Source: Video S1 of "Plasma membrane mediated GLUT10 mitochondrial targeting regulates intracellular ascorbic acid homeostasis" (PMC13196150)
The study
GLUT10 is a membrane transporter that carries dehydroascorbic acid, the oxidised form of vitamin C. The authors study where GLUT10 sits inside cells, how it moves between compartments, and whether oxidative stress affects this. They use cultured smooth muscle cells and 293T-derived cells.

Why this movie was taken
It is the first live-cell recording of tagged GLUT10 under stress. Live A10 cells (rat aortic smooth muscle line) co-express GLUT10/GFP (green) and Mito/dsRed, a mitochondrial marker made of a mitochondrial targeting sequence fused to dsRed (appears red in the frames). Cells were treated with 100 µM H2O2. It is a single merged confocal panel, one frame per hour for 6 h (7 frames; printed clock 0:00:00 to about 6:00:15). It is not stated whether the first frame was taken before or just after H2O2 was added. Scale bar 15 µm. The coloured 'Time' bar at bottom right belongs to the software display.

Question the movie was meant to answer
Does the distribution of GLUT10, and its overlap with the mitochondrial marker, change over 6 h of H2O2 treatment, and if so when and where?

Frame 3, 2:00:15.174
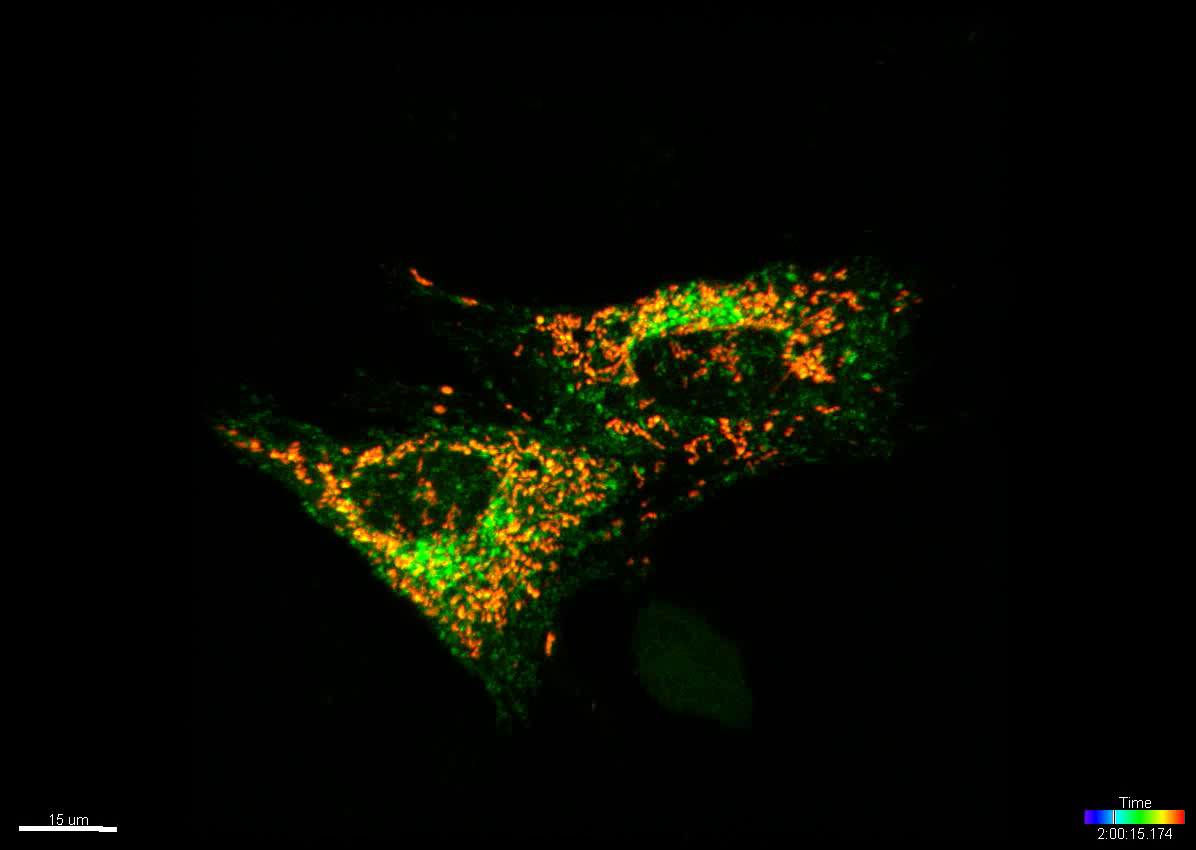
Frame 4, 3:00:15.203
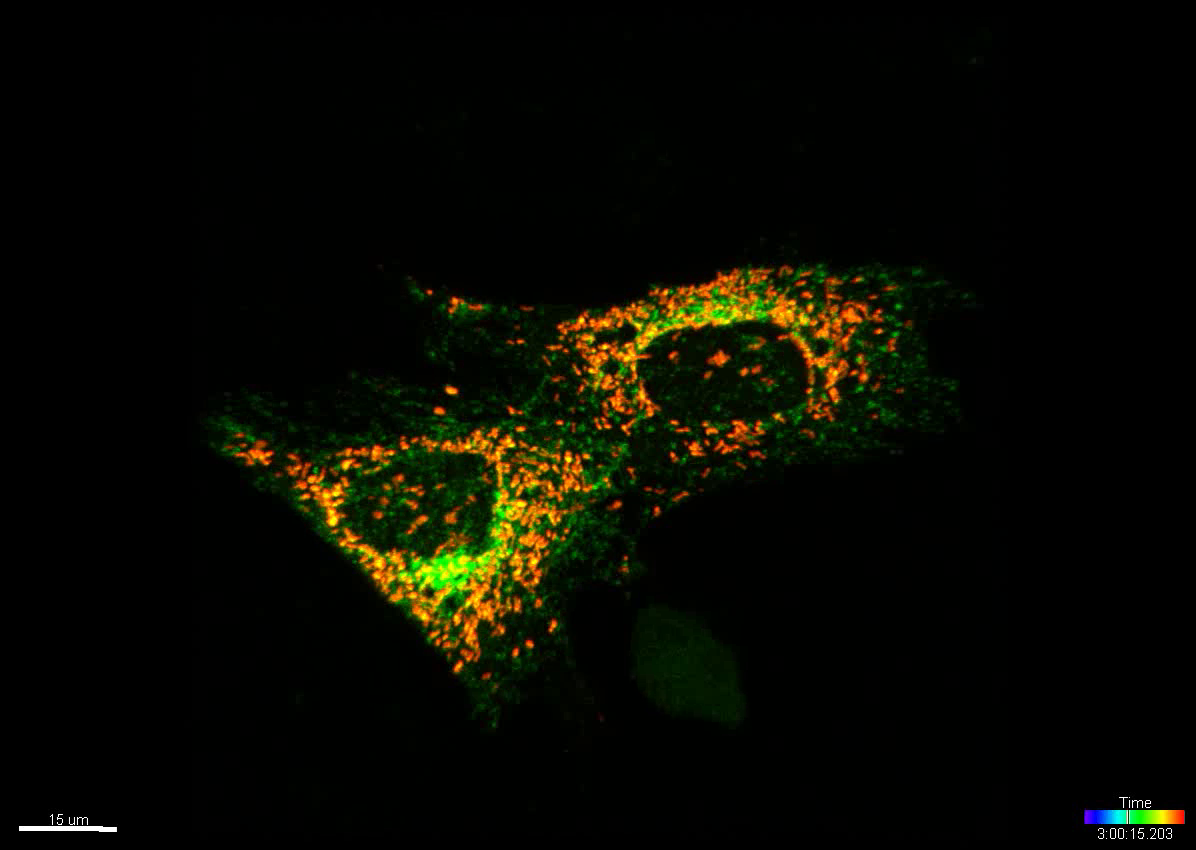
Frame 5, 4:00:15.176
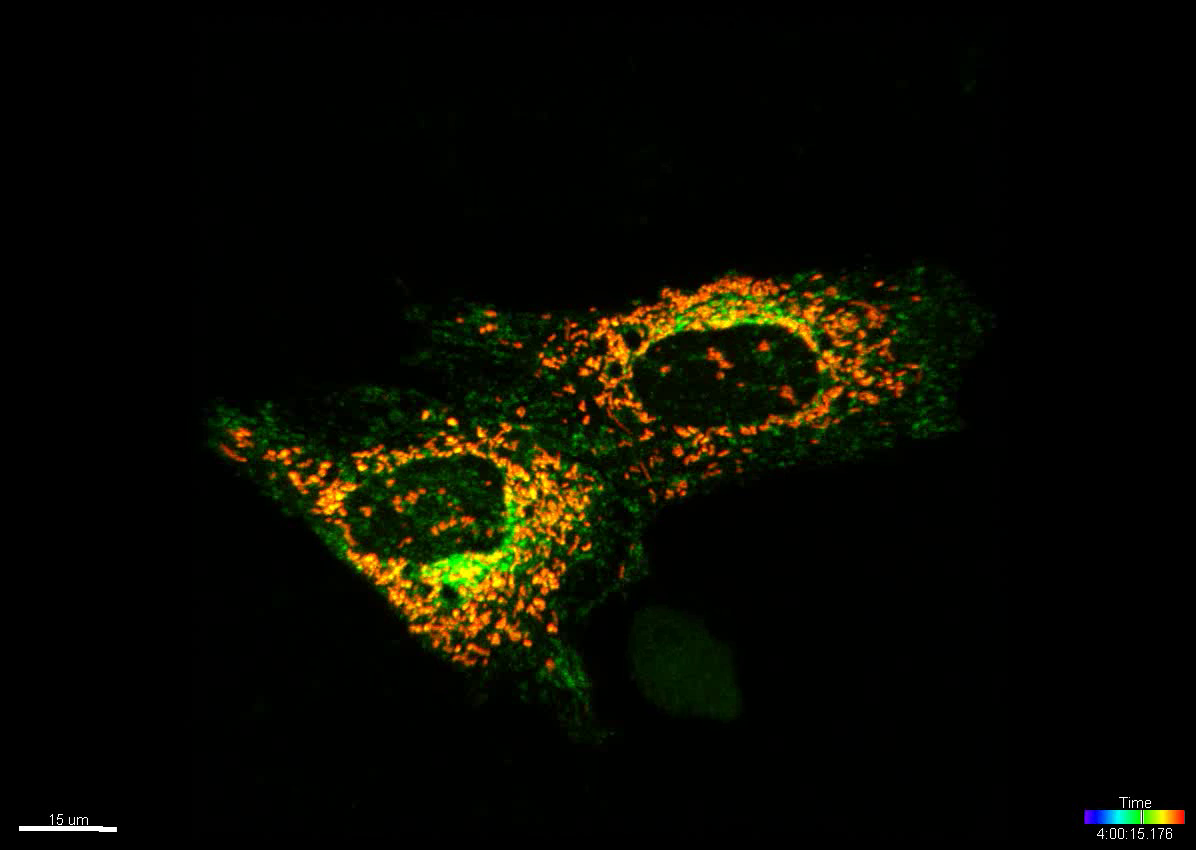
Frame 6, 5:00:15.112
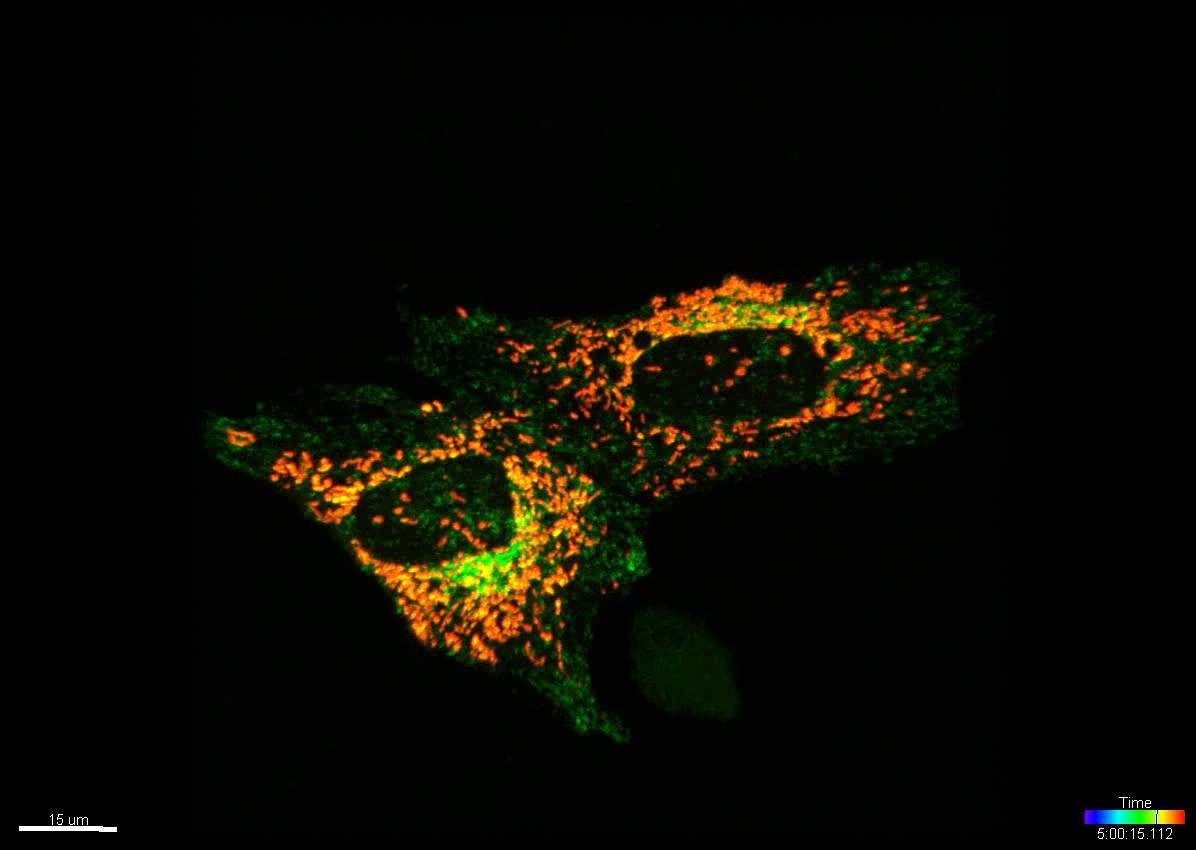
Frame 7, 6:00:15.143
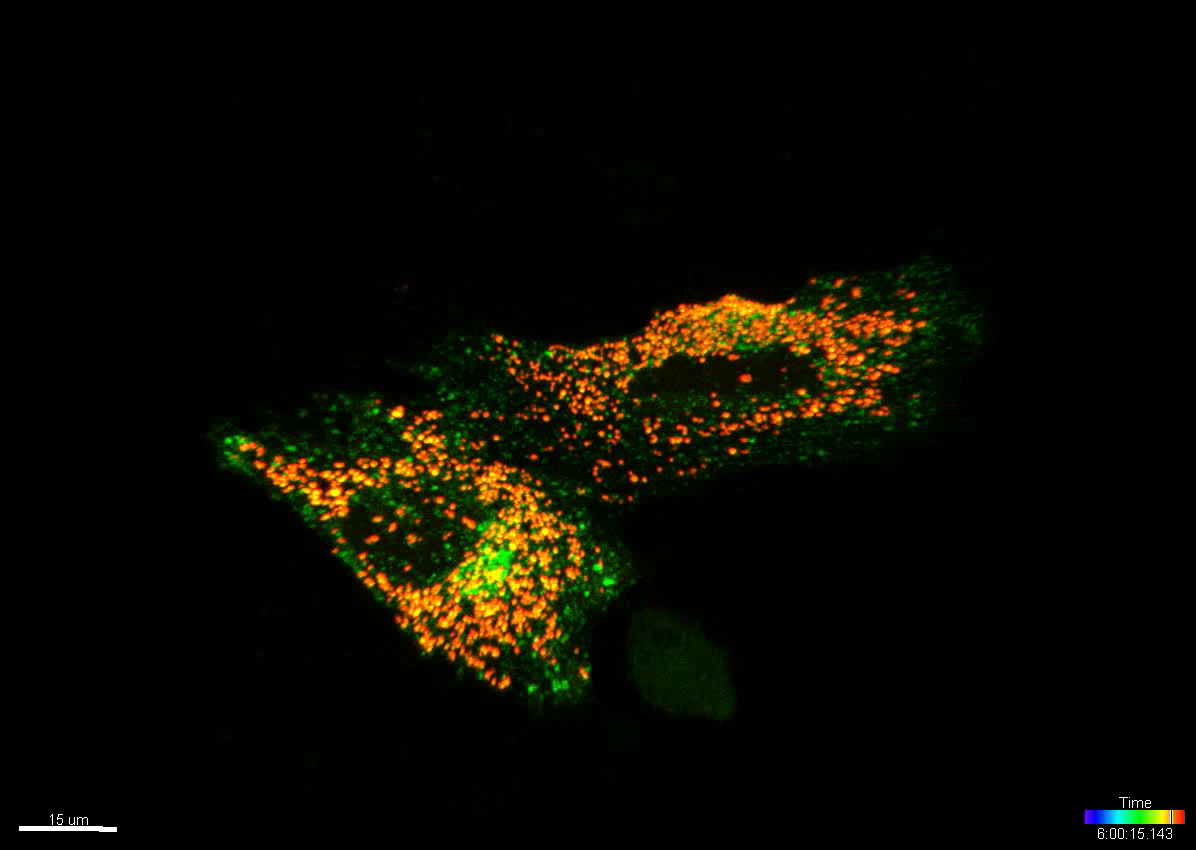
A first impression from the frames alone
Near-synchronous conversion of short mitochondrial rods into separate spheres between 5 and 6 h, after hours of relative stability. Seen: the two cells break up their networks at different times (lower cell largely by 2 h, upper by 3 h), then keep rods and short pieces through 5 h. By 6 h both hold mainly discrete spheres or short ovals, including pieces far from the nucleus and pieces over it. The lower cell contracts and the nuclear rims are lost in the same interval. Known: fission and loss of inner-membrane fusion fragment mitochondria. Inference: this looks like a second, threshold-like step rather than the end of gradual fission. Candidates are OPA1 processing, cytoskeletal collapse, ATP or calcium failure, or cumulative light stress. Hourly sampling limits how synchronous it can be called.

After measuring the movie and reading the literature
Stressed cells' mitochondria become beads by six hours
In two of two neighbouring muscle cells given hydrogen peroxide, mitochondria are shorter and more bead-like in the last hourly picture than in the preceding hours, a known stress response for which a sudden shared late switch was not shown.

Peroxide commonly breaks mitochondrial networks apart. The claim here is more specific: after hours of stability, rods in two neighbouring smooth muscle cells turn into spheres almost together between 5 and 6 h.

First, what counts against it. No test shows a distinct late step. The last-hour rise in roundness excludes zero in only one of two cells, and in neither is it larger than the rise during the first hour. The controls that would decide cause, untreated imaged cells and potential or viability probes, are absent and could not be run. A GLUT1-expressing cell under the same stated treatment keeps rods and a nuclear rim to the eye, yet its measured last-hour change is similar in size, so this measure cannot separate it from the GLUT10 cells.

The end state is nevertheless there. By eye, both cells hold mainly beads or short ovals at 6 h. Compared with 3-5 h together, pieces are rounder in two of two cells, even at reduced resolution. From 5 to 6 h they become shorter and more numerous without widening. Clipping does not imitate this. Blur can raise roundness in the upper cell, but it lowers object number, opposite to what happened. A nearby dim body keeps its size and edge sharpness.

Other parts need correcting. Both cells shorten most clearly within the first hour, so different break-up times are not supported. The lower cell retracts its tail but keeps its area; the upper loses about 13%. The nuclear gap narrows in both cells and the green rim fades, which could be a change in cell shape or a modest height shift.

I favour ordinary stress-driven fission with reduced fusion, about 60%. Light stress, a threshold event, focus and display effects remain at lower probability. The mechanism is inference.

The paper pictures these cells at 4 and 6 h in Figure 1B but plots only colocalization there and in Figure S2; Figure S3 is a 30-second vesicle series. I found no passage on mitochondrial shape. The nearest paper, PMC5320486, already reports peroxide-induced spherical mitochondria at 4 h; PMC6272060 links peroxide fragmentation to OMA1 and OPA1. What remains new is only this cell line and an hourly series of two cells. It is an ordinary result.

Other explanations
1. Separate threshold-like second event (potential, OPA1, calcium, ATP), about 12%. For: both neighbours end beaded, with nuclear gap and green rim changing in the same interval. Against: last step significant in 1 of 2 cells, not larger than the first step in either; one-hour sampling; no probe.
2. Cumulative light stress as main cause, about 15%. For: shared illumination, no untreated imaged control found. Against: the GLUT1 cell on the same hourly schedule did not visibly bead; mitochondria still tubular after 15 min of rapid imaging. Laser doses unknown, so not excluded.
3. Focus or cell-height change as the whole cause, about 8%; likely contributor to rim loss. For: nuclear gaps shrink together; blur can raise the upper cell's round fraction to 0.49. Against: nearby dim body keeps area (202 um2) and edge gradient (2.15 to 2.36); blur lowers counts and does not shorten objects.
4. Display, saturation or deconvolution artefact, about 5%. For: rising brightness, Huygens deconvolution in Methods. Against: clipping control negative.
Loss of cytoskeletal tension or early cell death is compatible and untestable here.

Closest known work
Nearest, opened: PMC5320486. H2O2 turns tubular mitochondria into small spheres ('mitospheres'), detectable at 4 h, 50-300 uM depending on cell type, Drp1-dependent, preceding caspase-3 activation. Same: agent, shape, time scale. Differs: H4 cells, LUHMES cells and rat neurons; no same-cell hourly series in the passages I read.
PMC6272060, opened: H9c2 and 143B, 200-400 uM H2O2 for 1 h, fragmentation and raised circularity via OMA1/OPA1. Differs: fixed cells, one time, higher dose.
PMC5346411, opened: membrane-potential tipping point for network collapse needing DRP1 and OMA1. Differs: CCCP and mtDNA loss.
PMC6851089, abstract only: rapid fragmentation after BAX recruitment. Differs: apoptosis trigger.
Left as new: only the A10 smooth muscle setting at 100 uM and an hourly series of two cells.

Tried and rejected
Could not be run: untreated imaged cells, treated cells imaged only at the end, potential/calcium/viability probes, finer sampling, raw z-stacks. Ran and came out against a distinct step: last-versus-first-step contrast; upper-cell interval tests; GLUT1 last-hour change similar in size. Rejected measures: connected-object sizes and half-local-maximum lengths, which merge as brightness rises; Hessian blob ratio, highest in the upper cell at frame 7 but ambiguous in the lower; automatic nuclear segmentation, replaced by a noisy gap profile. The 0.75 contour nearly abolishes the lower-cell change (0.25 to 0.28). PMC4059998 and PMC2970628 were not in the open collection.

